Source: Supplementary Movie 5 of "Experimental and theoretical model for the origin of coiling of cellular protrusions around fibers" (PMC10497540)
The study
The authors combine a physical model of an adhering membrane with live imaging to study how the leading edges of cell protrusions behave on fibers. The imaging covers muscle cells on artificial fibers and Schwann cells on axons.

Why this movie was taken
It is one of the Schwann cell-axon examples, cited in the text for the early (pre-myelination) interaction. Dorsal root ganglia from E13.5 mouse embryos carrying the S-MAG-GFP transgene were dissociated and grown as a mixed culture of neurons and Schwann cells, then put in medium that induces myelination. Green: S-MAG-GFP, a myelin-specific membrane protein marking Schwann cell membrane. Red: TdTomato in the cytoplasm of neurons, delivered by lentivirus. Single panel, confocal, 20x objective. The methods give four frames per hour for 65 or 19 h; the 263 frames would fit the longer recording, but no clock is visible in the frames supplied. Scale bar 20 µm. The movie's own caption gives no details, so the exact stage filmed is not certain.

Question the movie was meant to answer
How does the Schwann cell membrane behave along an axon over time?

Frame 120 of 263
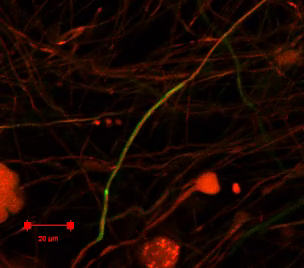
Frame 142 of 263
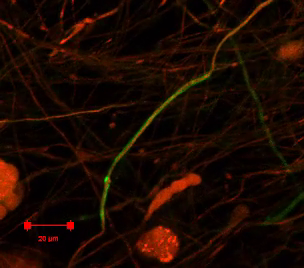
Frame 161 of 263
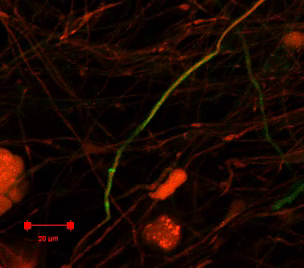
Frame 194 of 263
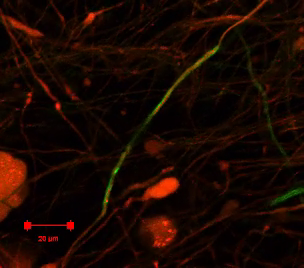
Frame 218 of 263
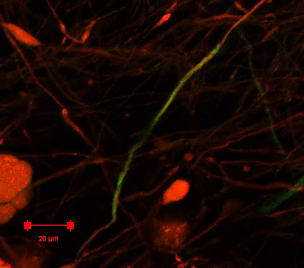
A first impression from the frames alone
The axon bends sharply at both ends of the Schwann-covered stretch, while the covered stretch stays a smooth arc. Seen: from about frames 127-128 a sharp bend forms just above the upper S-MAG-GFP end, while the lower elbow lies at or close to the lower end. Between them the covered axon curves gently. The upper bend opens at about frames 167-172 and returns at the membrane end by about 177-195. Inference: the membrane may stiffen the axon, so slack or compression is taken up where coverage stops. The background model treats the fiber as a passive support, so mechanical feedback from membrane to fiber would be an extra element. Against this, the lower elbow formed at about frames 90-92 while membrane still ran past it, and neurites cross near the upper bend.

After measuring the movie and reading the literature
Axon bends near ends of its glial sleeve
On one nerve fiber in a dish, sharp bends lay near both ends of the stretch covered by a glial cell for part of the film, but only one of three bends began at an end of the cover, and the cause was not tested.

The claim was that an axon hinges at both ends of its Schwann cell cover while the covered stretch stays smooth, as if stiffened. The tests this needs, cutting crossing neurites or measuring stiffness, cannot be done on a film, so every cause below is inferred.

I traced one axon and located the ends of coverage from the green to red ratio. Three sharp bends occurred. Only one of the three began at an end of the cover. This is the upper bend, where turning rose from 7-10 degrees to 20-27 in frames 127-166, against 13-16 on the bare axon above and 15-17 inside the cover. Its return at frames 177-195 is visible but no sharper than the rest. The lower elbow, 32-46 degrees in frames 91-166, appeared between frames 90 and 91 with a sideways jump, inside the cover; at frames 104-110 membrane still reached 6.5 micrometres beyond it. The membrane end then receded as the elbow shifted outward, and they crossed near frame 130. The third bend, 26-27 degrees, sat at a green bead inside the cover in frames 66-84 and is visible in the authors' Fig. 2. Drift and repeated frames do not explain them.

In Movie 6, the one other axon measured bent more within its cover (10-19 degrees) than toward its one visible end (5-13); that cell is at a later stage.

I favour an axon moved and bent by a shifting network, its bends coinciding with the membrane ends for a time. Neurites cross near the upper bend, and tension and adhesion are known to set junctions in cultured axons (PMC5478281). Several results do not favour this. The crossings are dense and I did not compare them with chance. At the elbow the crossing neurites meet the axon above the bend. The upper bend and membrane end travelled together in frames 134-158. Covered axon varied less than bare axon in frames 20-60, although from frame 127 the two overlap. Late stiffening by the sleeve therefore remains possible, as does a membrane end stopping at an existing elbow.

The passages read in the source, Fig. 2 and Supplementary Fig. 1 describe spiralling and not these bends; the authors do state that protrusions can bend fibers and that their model holds the fiber fixed. What is left as new is a temporary coincidence on one axon.

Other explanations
(1) Membrane stiffens the axon and slack goes to its ends (about 15%). For: bends of 20-43 deg at both ends in 127-166; upper bend and end move together in 134-158; covered axon varied less than bare axon in frames 20-60 (SD 3.2 against 5.3 deg), though that also contains tracing noise. Against: only 1 of 3 bends began at an end; 26-27 deg bend inside coverage at 66-84; in 127-222 interior turning (12-19) is not below bare turning (8-16); 0 of 1 other axons. Late stiffening after about frame 120 is not excluded.
(2) The membrane end stops at an existing bend (about 12%). For: the lower end receded about 12 px relative to the bead to within 3-6 px of an elbow already present. Against: it crossed the elbow, which also moved; the upper end later passed its bend by 11-23 px.
(3) Traction at the membrane edge (about 6%). For: authors say protrusions can move and bend fibers. Against: the elbow formed well inside the lower membrane edge.
(4) Artefact of drift, scan or tracing (about 3%). Against: visible in raw red frames over tens of frames.
Remaining 9%: none of these, including out-of-plane movement.

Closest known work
Nearest: PMC5478281 (opened by passages), time-lapse of cultured olfactory axons whose junctions are set by tension and adhesion. Same: axons change direction at contacts in a live network. Differs: no myelinating membrane. Left as new: only the temporary coincidence of bends with both ends of Schwann coverage on one axon.
PMC5760505 (opened): review of mechanically driven sheath elongation; passages read do not describe bends at sheath ends.
PMC3267745 (opened): live oligodendrocyte processes spiral on neurites; passages read do not treat axon bending.
PMC10497540 (source, opened): fiber bending by protrusions in general only.
PMC11759361 (not opened; opening of abstract): artificial axon stiffness affects ensheathment.
Searches 22, 23, 28, 29, 30, 35, 36 showed no paper on bends at ends of early Schwann coverage.

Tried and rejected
Tracing first failed on a library argument and was rewritten. The first turning measure under-read the tight bead bend, so traces were refined and shorter arms used; one analysis crashed on missing values and was rerun. Rank correlation of upper end with bend position (0.37 to 0.66, but also 0.63 in frames 85-120 before the bend) was rejected: both share the elbow reference. Mean signed turning against distance from the upper end peaks at -13.8 deg just outside the end in 127-166 and is absent in 66-120: this supports the observation for one event. Not done: slack (contour over chord), count of crossings at bends against chance, depth.

